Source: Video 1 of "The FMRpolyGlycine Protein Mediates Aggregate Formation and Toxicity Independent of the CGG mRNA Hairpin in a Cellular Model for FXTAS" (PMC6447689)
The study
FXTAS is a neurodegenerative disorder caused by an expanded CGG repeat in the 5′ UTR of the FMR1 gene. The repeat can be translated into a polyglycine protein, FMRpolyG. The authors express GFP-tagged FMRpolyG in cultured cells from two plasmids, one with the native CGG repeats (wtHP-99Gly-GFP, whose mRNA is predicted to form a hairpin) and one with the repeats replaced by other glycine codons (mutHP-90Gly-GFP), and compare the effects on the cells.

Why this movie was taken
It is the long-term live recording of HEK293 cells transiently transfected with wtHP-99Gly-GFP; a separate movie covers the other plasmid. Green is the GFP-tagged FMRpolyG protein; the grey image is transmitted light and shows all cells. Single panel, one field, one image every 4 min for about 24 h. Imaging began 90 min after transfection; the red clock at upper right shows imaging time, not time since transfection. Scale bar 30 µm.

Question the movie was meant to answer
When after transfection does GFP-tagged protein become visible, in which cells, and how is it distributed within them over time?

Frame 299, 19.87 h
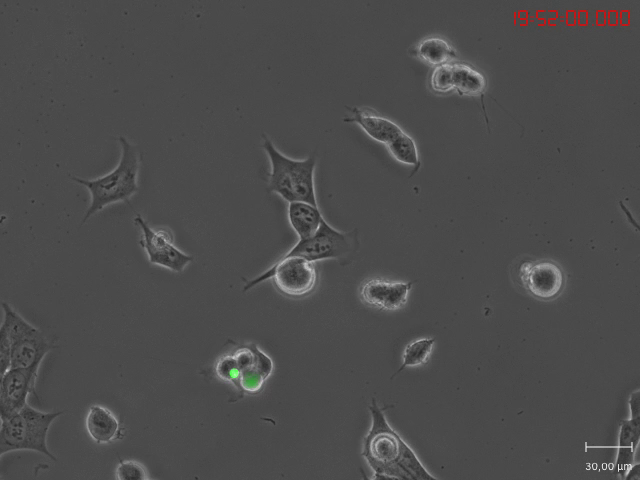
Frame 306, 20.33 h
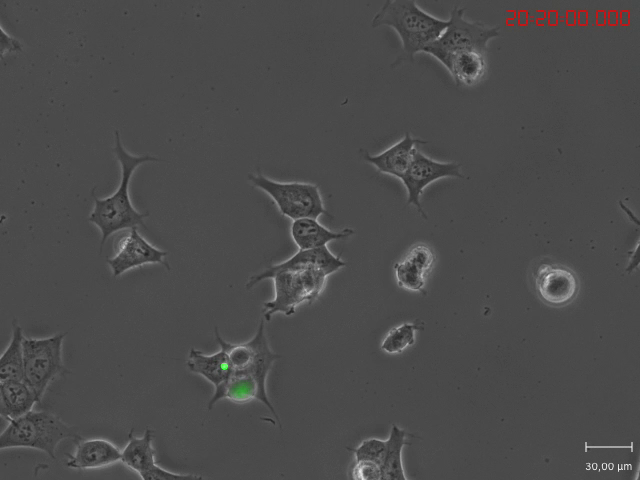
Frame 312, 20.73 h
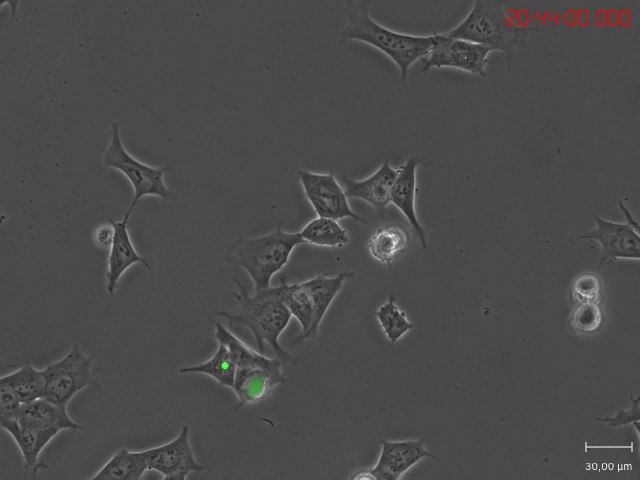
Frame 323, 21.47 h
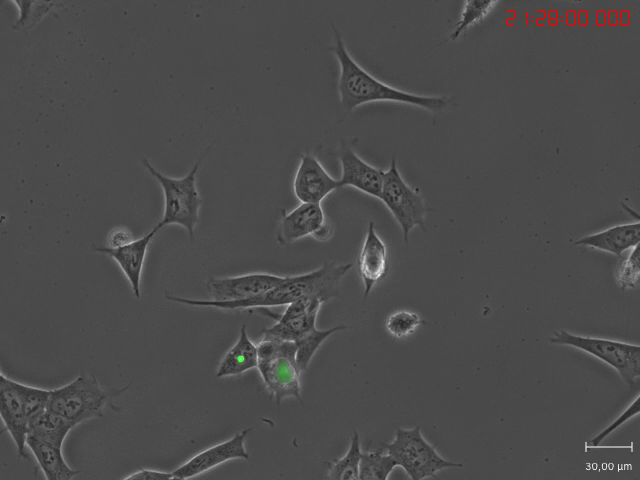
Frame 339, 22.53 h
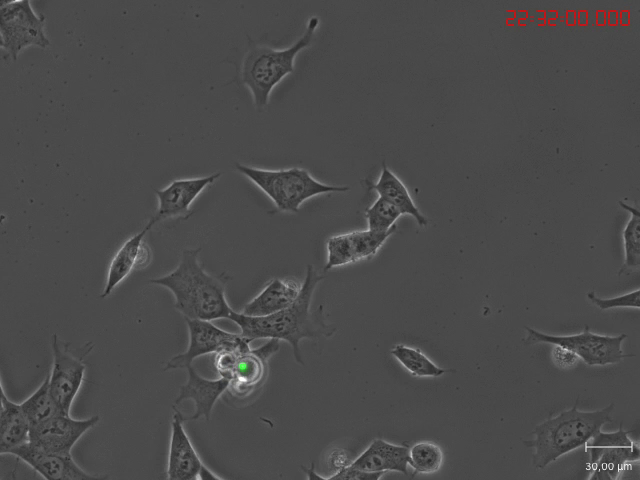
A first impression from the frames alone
The aggregate-free daughter makes no visible FMRpolyG of its own for about 4 h. Seen: after 19.73 h no second focus or new diffuse signal can be assigned to the sister that lacks the inclusion, although its outline is often hidden. Inference: if the mother was still making protein, half of its mRNA, soluble protein and plasmid should have reached this sister and begun a new focus. Its absence, with the nearly flat inclusion signal after about 12-15 h, suggests that synthesis had largely stopped, that plasmid segregated with the other daughter, or that nucleating a new aggregate is slow and improbable below a threshold.

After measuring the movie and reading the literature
Clump-free sister cell: silence not actually tested
In the one division filmed, the daughter that missed the green clump showed no clump of her own for the roughly 45 minutes she could be recognised, but the movie hides dim green and she is then lost in a heap of cells, so it cannot show that she makes no protein.

What could not be tested comes first. The movie has one usable division, the sister cannot be followed to its end, and dim soluble protein cannot be measured because the green display is clipped.

A HEK293 cell carrying one FMRpolyG inclusion since about 5.5 h of imaging divides near 19.6-19.7 h. One daughter re-spreads with the inclusion; the other sits as a round cell on a neighbour. In 11 of 11 frames (297-307) the sister shows no focus. The detector works: the mother's own earliest foci, pasted at the sister's position, were found in 11 of 11 frames each. So for about 45 minutes she truly has no compact focus.

The claimed four hours is not supported. After 45 minutes, generously 1.3 h, she merges into a composite with the host cell and a diffuse GFP-positive cell, then a bright clump. That clump fails its control: the diffuse cell's green falls from about 12,000 units to zero at frame 345 and a bright diffuse cell is back at frame 356. Absence of signal there means nothing.

Nor would dim protein be seen earlier. Background green is exactly zero. The mother showed no diffuse green before her focus and essentially none while it grew, although the paper shows diffuse FMRpolyG-GFP in such cells.

The argument that synthesis had stopped rests on a flat inclusion signal. The display saturates: going out of focus raised it 1.6-2.2 fold. Pooled over 14-24 h it rises slowly (+88/h, 34 to 133), but within 14-18 h, and after division, the slope does not differ from zero. I therefore cannot claim continued growth, and a stop in synthesis is not excluded. It is simply not measurable here.

I found no mention of daughters in the source paper, which uses the movie for aggregate onset; seven of its eight figures track no divisions. The biology is known in kind: polyglutamine aggresomes in HEK293 go to one daughter, and inclusion-free daughters in many cases form a new aggresome later (Rujano 2006). What is left is a single FMRpolyG example without follow-up.

Verdict: the lack of a focus is seen for about 45 minutes in one cell; its cause is untested. Display, visibility and time limits are the likeliest account (about 0.75). Loss of expression in the sister is possible without specific support (0.04). Raw fluorescence, or a longer recording with a soluble reporter, would decide it.

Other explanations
1) Synthesis had largely stopped. FOR: growth slows after about 12-14 h; within-phase slopes at 14-18 h and after division do not differ from zero. AGAINST: the signal is saturated, so flatness is not protein amount; pooled 14-24 h slope is positive, though part may be a step across mitosis; CMV-driven construct. The protein is long-lived (about 70% of GFP left 48 h after tet-off, Fig. 8G), so even a stop would leave any inherited soluble share in place. About 0.09.
2) Plasmid stayed with the inclusion-bearing daughter. FOR: uneven partitioning of transfected DNA foci is documented. AGAINST: no DNA label; inherited mRNA would still be shared. About 0.06.
3) Soluble protein in the sister below a nucleation threshold. FOR: shown for mutant huntingtin in yeast; no focus in 45 min. AGAINST: nothing here separates it from invisibility. About 0.06 as sole cause.
4) The inclusion had taken up the soluble pool, so she was born with little. FOR: no visible pool around it. AGAINST: same clipping. About 0.04.

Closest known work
Nearest: PMC1750924 (Rujano 2006; opened). Same: HEK293 and O23 time-lapse of polyglutamine aggresomes; one daughter gets the aggregate, the other is inclusion-free. Differs: different protein and centrosome-linked aggresome; they also saw de novo aggresomes later in many inclusion-free daughters. Left as new here: only one FMRpolyG example of one-sided inheritance, without follow-up.
PMC8368079 (opened): yeast mHtt inclusions need a threshold concentration; some cells formed none in 2-6 h. Different organism and protein.
PMC6018535 (opened): FMRpolyG-GFP in COS7; falling positive fraction attributed to division, death and possible plasmid loss. Population data, no sister pairs.
PMC10559310 (opened): plasmid foci partition asymmetrically; DNA, not protein. PMC4932973 (cited there) could not be opened.

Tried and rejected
Searched the clump at frames 333-355 for a new focus: only weak shifting patches, read as the out-of-focus diffuse cell that reappears at frame 356. Weak specks at frames 311-314 near (234,373) coincide with the bright junction between cells, not with a visible green dot. Summed inclusion signal as a synthesis meter: rejected, defocus alone raises it 1.6-2.2 fold. My earlier reading that the inclusion keeps growing to the end: withdrawn, because block-bootstrap slopes within each phase include zero. Following the sister to frame 360: impossible after about frame 308-316. Second sphere being the host or adherent cell: less likely, as host, diffuse cell and two spheres are visible together at frames 297-302.

